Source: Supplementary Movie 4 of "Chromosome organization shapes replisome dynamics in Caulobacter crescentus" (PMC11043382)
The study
The authors film live Caulobacter cells to ask how the two replisomes, the protein machines that each copy one arm of the circular chromosome, are arranged during DNA replication. This species replicates its chromosome only once per cell cycle.

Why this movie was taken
It shows the flip1-5 strain (CB15N background), in which a piece of the left chromosome arm (+3611 to +4038 kb) is inverted. This places a parS site, where SMC proteins load, about 427 kb from the replication origin and alters how the two arms align. Cells express DnaN-sfGFP, the replisome sliding clamp, from its native locus. Single panel: phase contrast (grey, cells dark) overlaid with DnaN-sfGFP fluorescence, apparently in the inferno colour scale used in the paper (purple dim, yellow to white bright). Cells grow on an M2G agarose pad at 28 °C. One frame every 2 min; printed clock 00:00 to 03:18 h:min. Scale bar 10 µm.

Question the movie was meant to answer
How is DnaN distributed inside cells of this strain over time, as they grow and divide?

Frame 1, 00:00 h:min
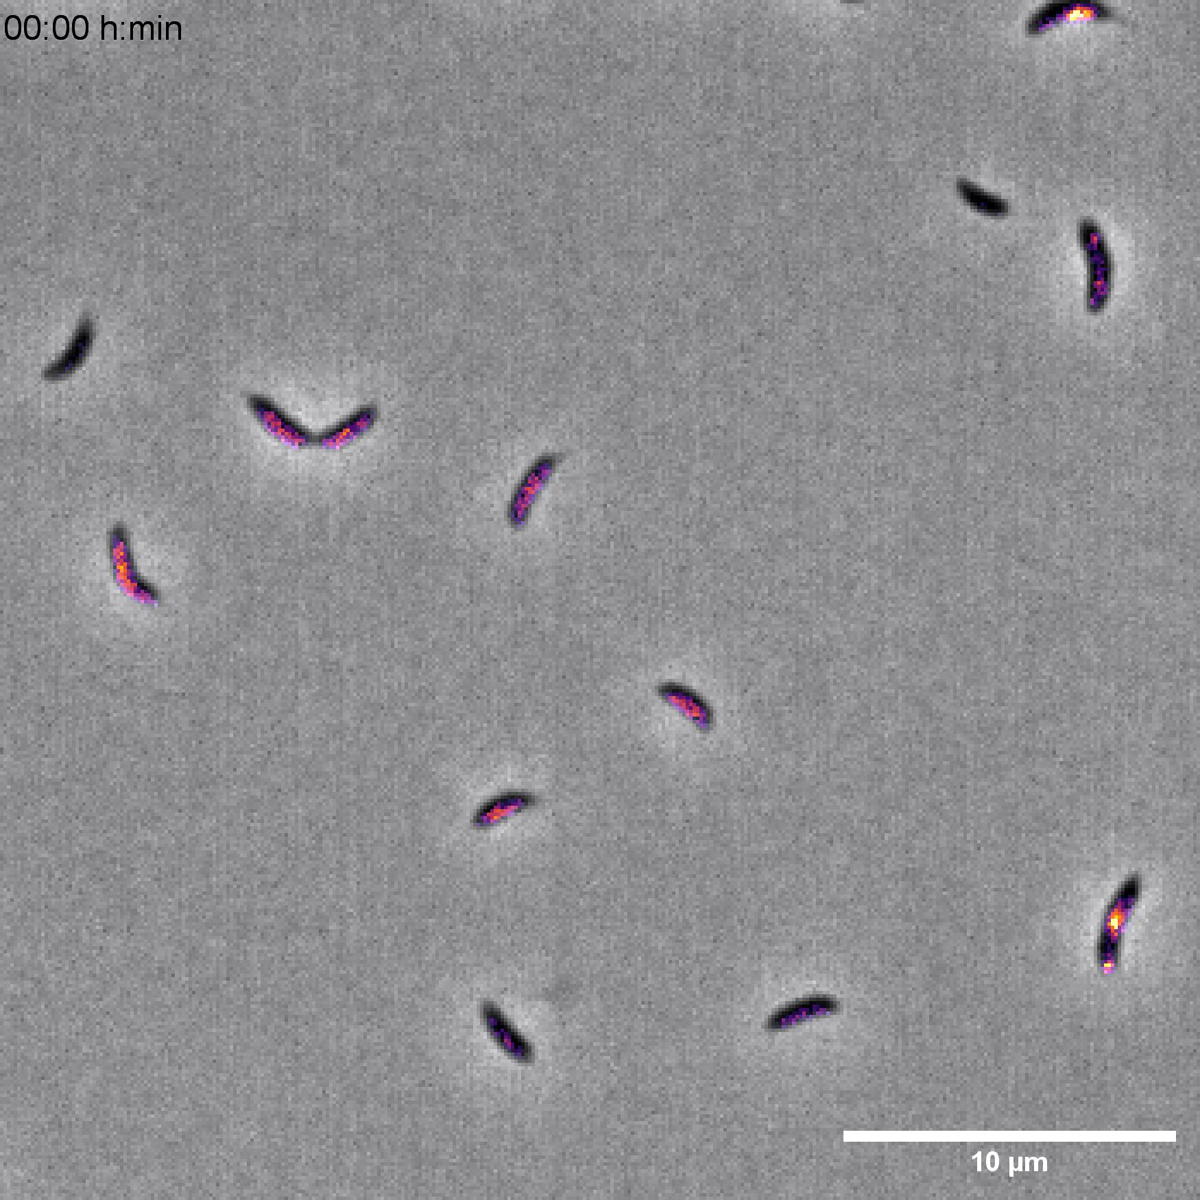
These Caulobacter cells are at different points of the cell cycle, and most are not visibly copying DNA. A newborn swarmer normally holds one circular chromosome with its origin at the old pole; once it becomes a stalked cell, replication starts there and two replisomes travel along the left and right arms toward the terminus. DnaN, the sliding clamp, reports this: clamps loaded repeatedly onto lagging strands accumulate into a bright focus (shown for E. coli, PMC4284645), while unloaded clamps diffuse through the cytoplasm. SMC loaded at parS by ParB normally zips the two arms together, which could keep the replisomes close. In flip1-5, SMC still aligns the arms, but starting from the relocated parS about 427 kb from the origin (PMC5583512). Loci that the two replisomes reach at the same time should therefore no longer be paired, so the test is whether the replisomes stay together or separate.

In most short cells DnaN is grainy and spread out, as expected before initiation, and a few cells show almost none. The V-shaped pair, joined at a deep constriction, has diffuse clamp in both halves, so it has probably finished replication and is close to dividing. Two cells stand out: one at the field's edge has a single strong focus, and a longer one has a bright focus near midcell plus a weaker one at a pole, possibly replisomes already apart. One frame cannot settle whether these two foci belong to the same replication round.

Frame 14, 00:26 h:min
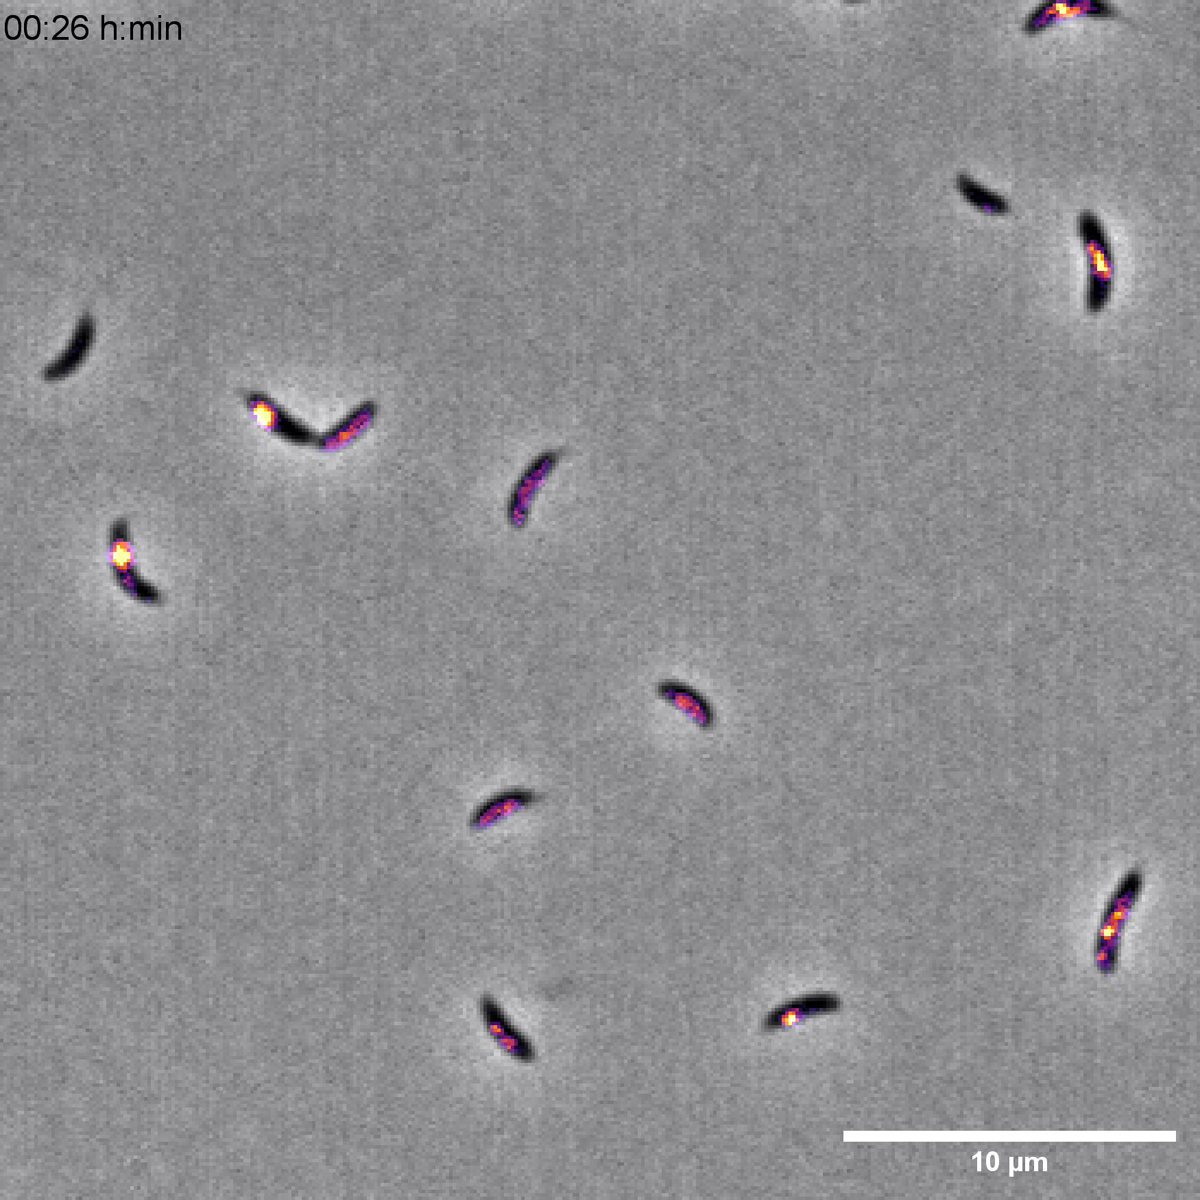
Several cells have now started copying their chromosome, and each start gathers DnaN from the cytoplasm onto DNA within a few minutes. The first are the arched cell at 00:06, with a focus near one pole, and the bottom cell at 00:08. In the V-shaped pair, one half goes from diffuse clamp at 00:12 to an intense focus near its outer pole by 00:18, and the rest of that half darkens. Its sister stays diffuse, so the two cytoplasms are probably already sealed off from each other. The focus-forming half has a short stalk at its outer pole, which fits a stalked daughter, known to initiate immediately, while the swarmer daughter waits. The bent cell below makes the same switch between 00:24 and 00:26.

Cells that initiated earlier look different. One upper cell's focus, near one end at 00:08, now lies close to midcell, as expected for replisomes advancing along the arms. The bottom cell now has two weaker spots about 0.6 µm apart, and the long cell holds several. That fits separating replisomes, though clamps left behind on DNA could add spots. The short cells still diffuse are probably pre-initiation swarmers.

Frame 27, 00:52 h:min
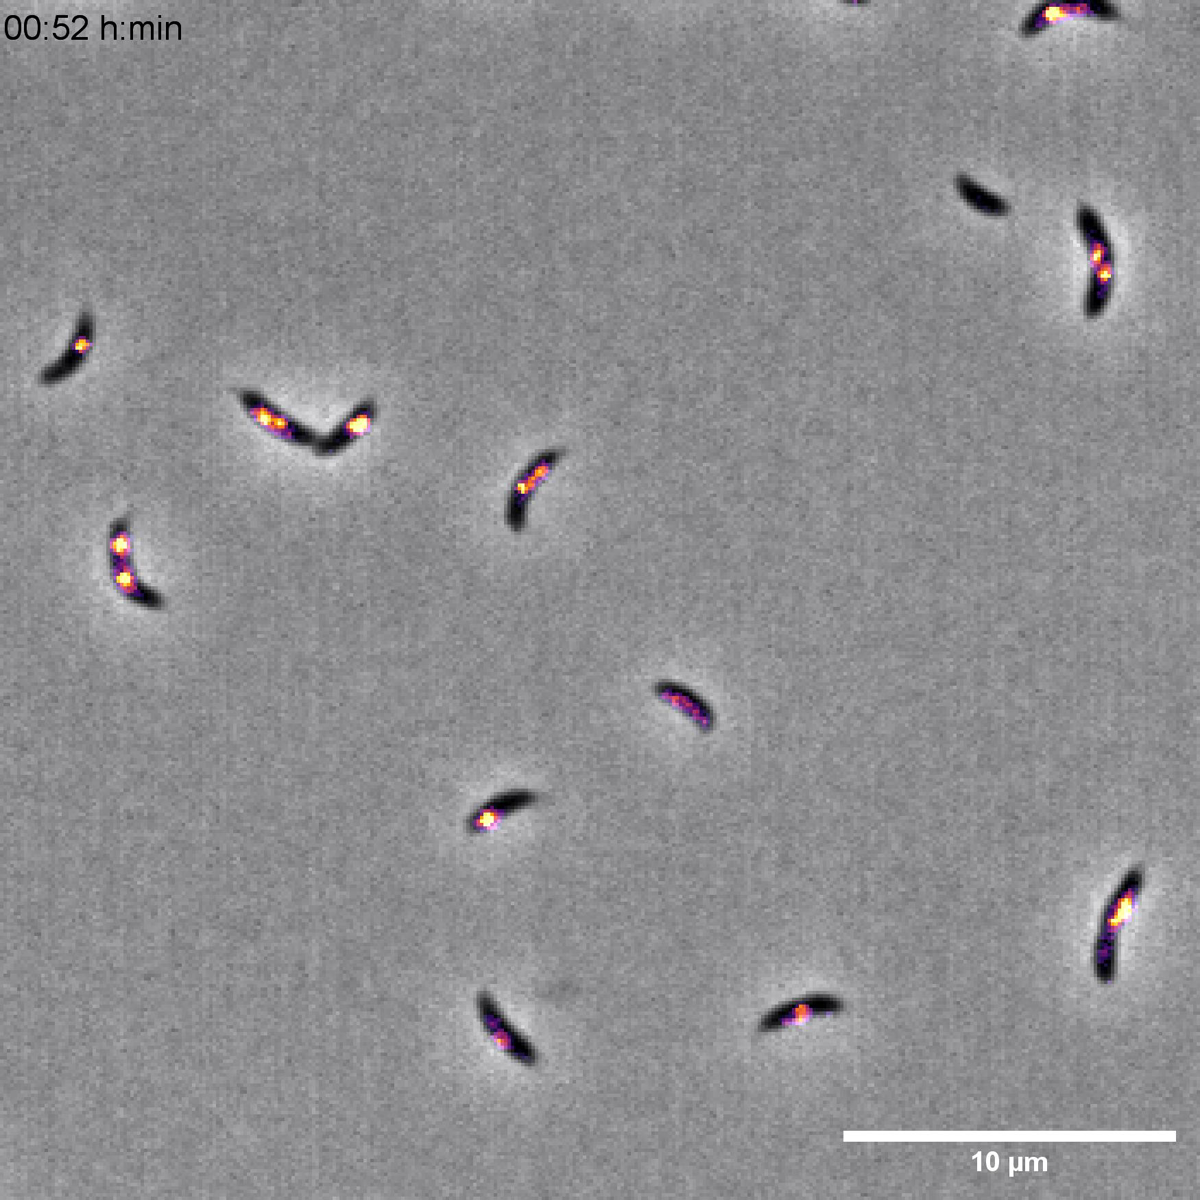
A second group of cells starts replicating, while cells that started earlier show their two replisomes moving apart. The central curved cell gathers DnaN into a focus at 00:36, the waiting half of the V-shaped pair at 00:38, and the short curved cell at 00:40–00:42. The V's waiting half thus starts about 20 min after its sister, as expected of a swarmer daughter that must first differentiate. The nearly dark cell at the field's edge also forms a focus by 00:44, so it probably did have clamp, just too dilute to see clearly.

The bent cell is the clearest case: its single focus resolves by 00:44 into two of similar brightness, still about 1 µm apart at 00:52. Similar brightness favours two working replisomes over one plus leftover clamps. Separation is not one-way everywhere, because the V's first half alternates between one and two spots, so its replisomes are probably loosely tethered by flexible DNA. Offset arm alignment could explain this, but this movie has no wild type for comparison. In the long cell, scattered spots have gathered into one elongated cluster, possibly as replisomes converge.

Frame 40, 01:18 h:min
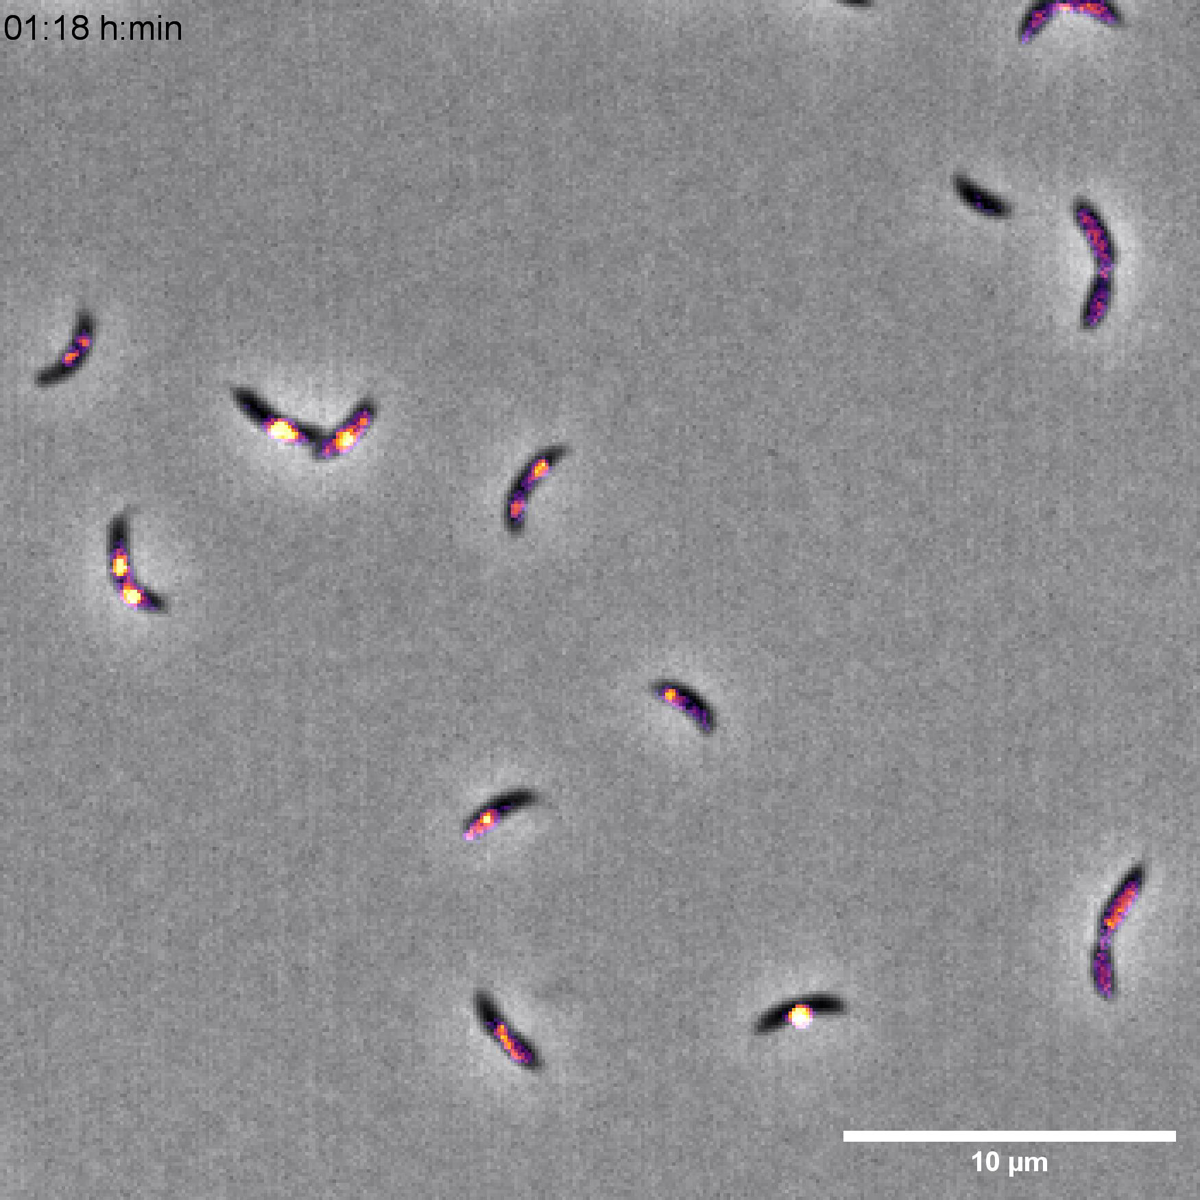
Three of the oldest replicating cells finish copying their chromosomes, and they release their clamps far faster than they separated their replisomes. In the upper cell, the two replisomes 0.6 µm apart at 00:52 merge into one focus near midcell at 00:56, and DnaN is diffuse by 01:00. The long cell and the one at the top edge lose their foci in the same window, supporting convergence in the long cell. The replisomes probably meet at the terminus, and the clamps then unload as synthesis ends. DnaN stays diffuse through 01:18 while the upper and long cells constrict at midcell, as expected with no new round before division.

Cells in mid-replication keep changing arrangement. The bent cell's pair shifts toward its other pole, smearing and resolving repeatedly, yet ends again about 1 µm apart. The central curved cell reaches about 1.4 µm, while the V's first half gathers into one bright focus farther from its outer pole. One waiting short cell shows a polar focus only at 01:18, possibly initiation.

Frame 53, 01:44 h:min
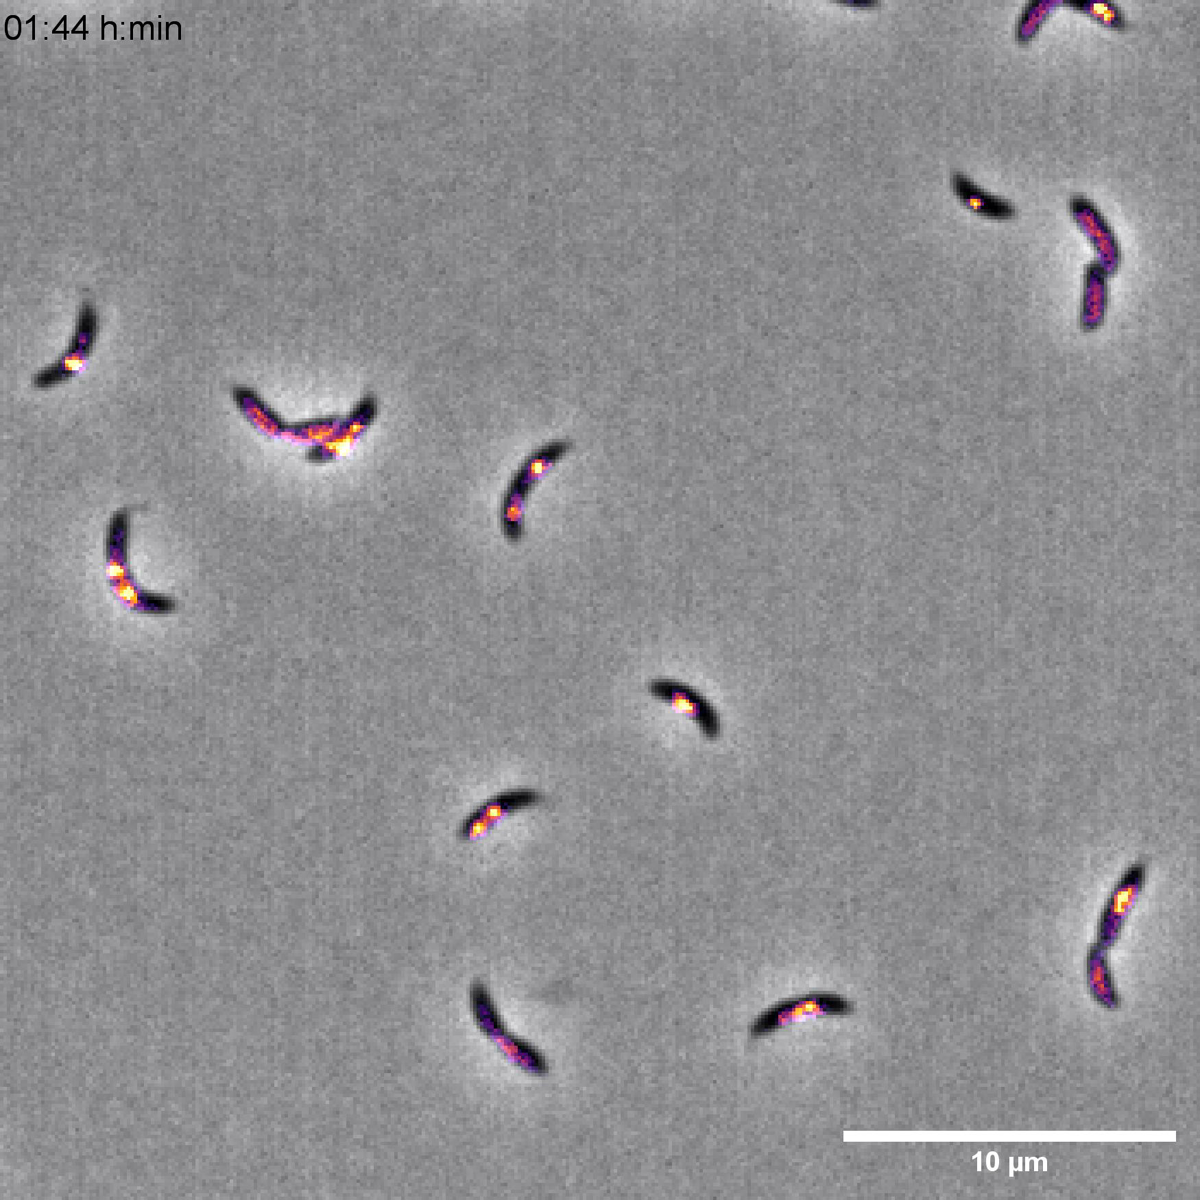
The bent cell shows that its separated replisomes can come back together. Its two foci move out to about 1.9 µm apart by 01:32, then close to about 0.8 µm near midcell by 01:44, both still bright. The arms are probably bringing them toward a shared terminus, although this pair has fluctuated before.

Two other cells finish copying. The V's first half keeps one intense focus through 01:32 but has diffuse DnaN by 01:36, so its round lasted nearly 80 min. The bottom cell gathers its clamps into one midcell focus, then disperses them between 01:40 and 01:44 as it constricts.

A new round begins in one half only of two dividing cells: the long cell by 01:22–01:26 and the top-edge cell by 01:44. The opposite halves stay largely diffuse, suggesting sealed compartments and early-starting stalked daughters. The short cell's polar focus persists and moves inward, confirming initiation at 01:18, and the nearly dark small cell starts by 01:40.

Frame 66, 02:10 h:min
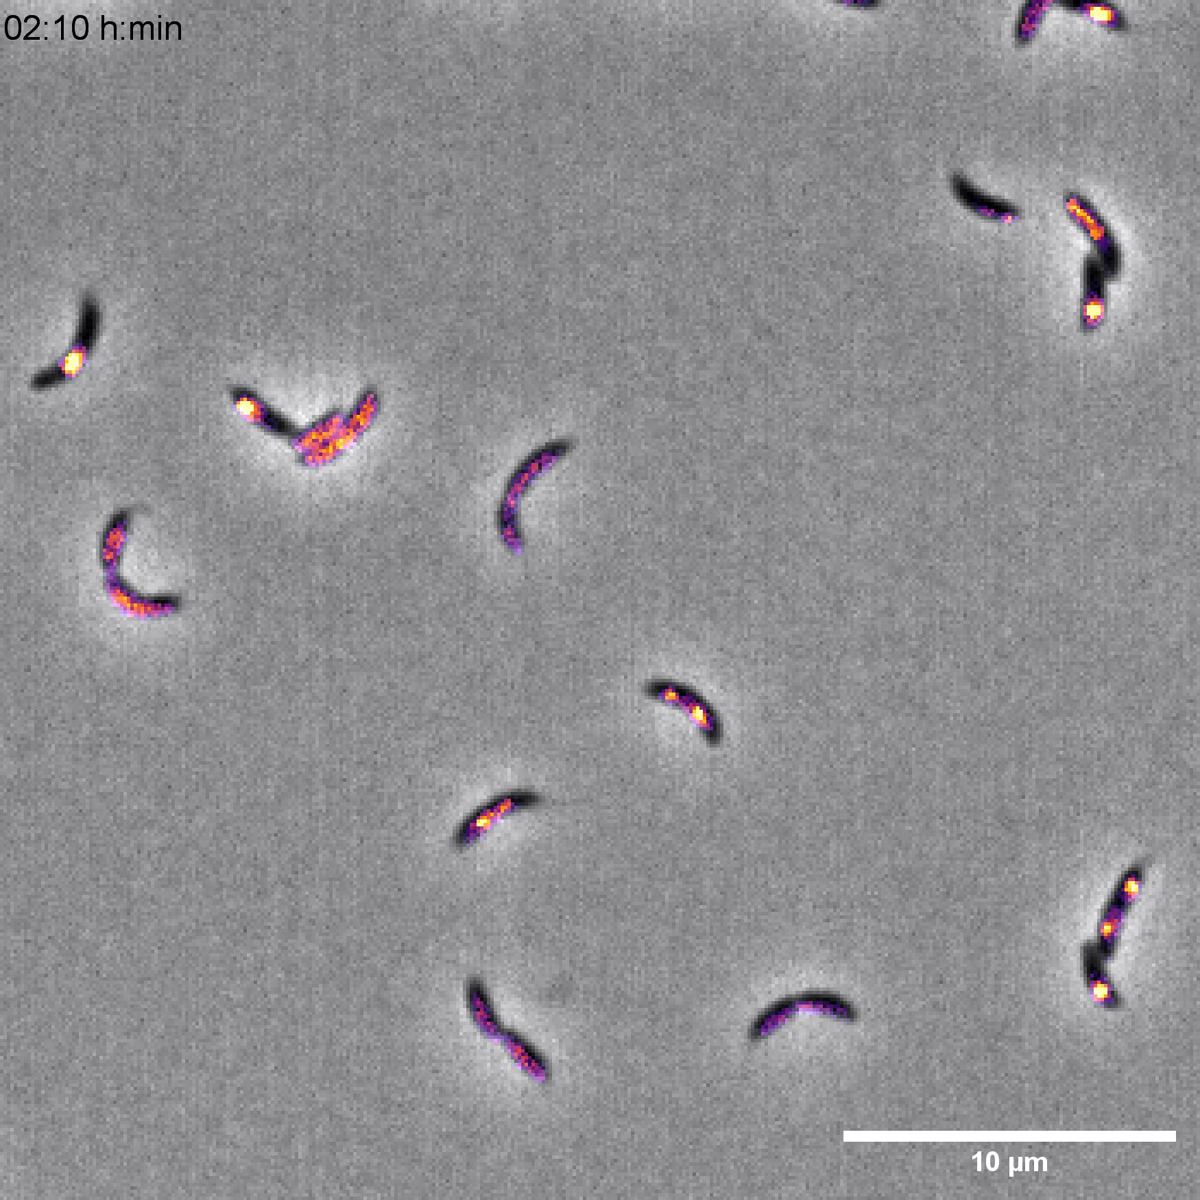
Four more cells complete replication, and three of them show the replisomes meeting before the clamps come off. The bent cell supports the earlier guess of convergence: its two foci fuse into one intense focus at 01:48, DnaN is largely diffuse by 01:52, and the cell then constricts. The central curved cell's separated pair draws into one midcell cluster by 02:02–02:04 and disperses by 02:06–02:08. The arched cell gathers its clamps into one midcell focus from 01:52 and disperses them at 02:04, ending an unusually long round of about 118 min. The V's second half follows between 02:08 and 02:10, so its round, like the bent cell's, took roughly 85–95 min. In the field-edge cell, an uneven pair about 0.8 µm apart joins at 02:00, but the clamps are still loaded at 02:10.

New rounds start in separate daughter compartments. In the upper dividing cell, one half forms a focus by 01:48 and the other by 01:56. The V's first half, now dividing, gathers clamp in its outer daughter by 02:06. In the long cell, the early half's replisomes separate to about 1.4 µm, while its sister initiates by 02:06, about 40 min later. The short central cell's single focus also splits, to about 1 µm, so separation recurs across cells.

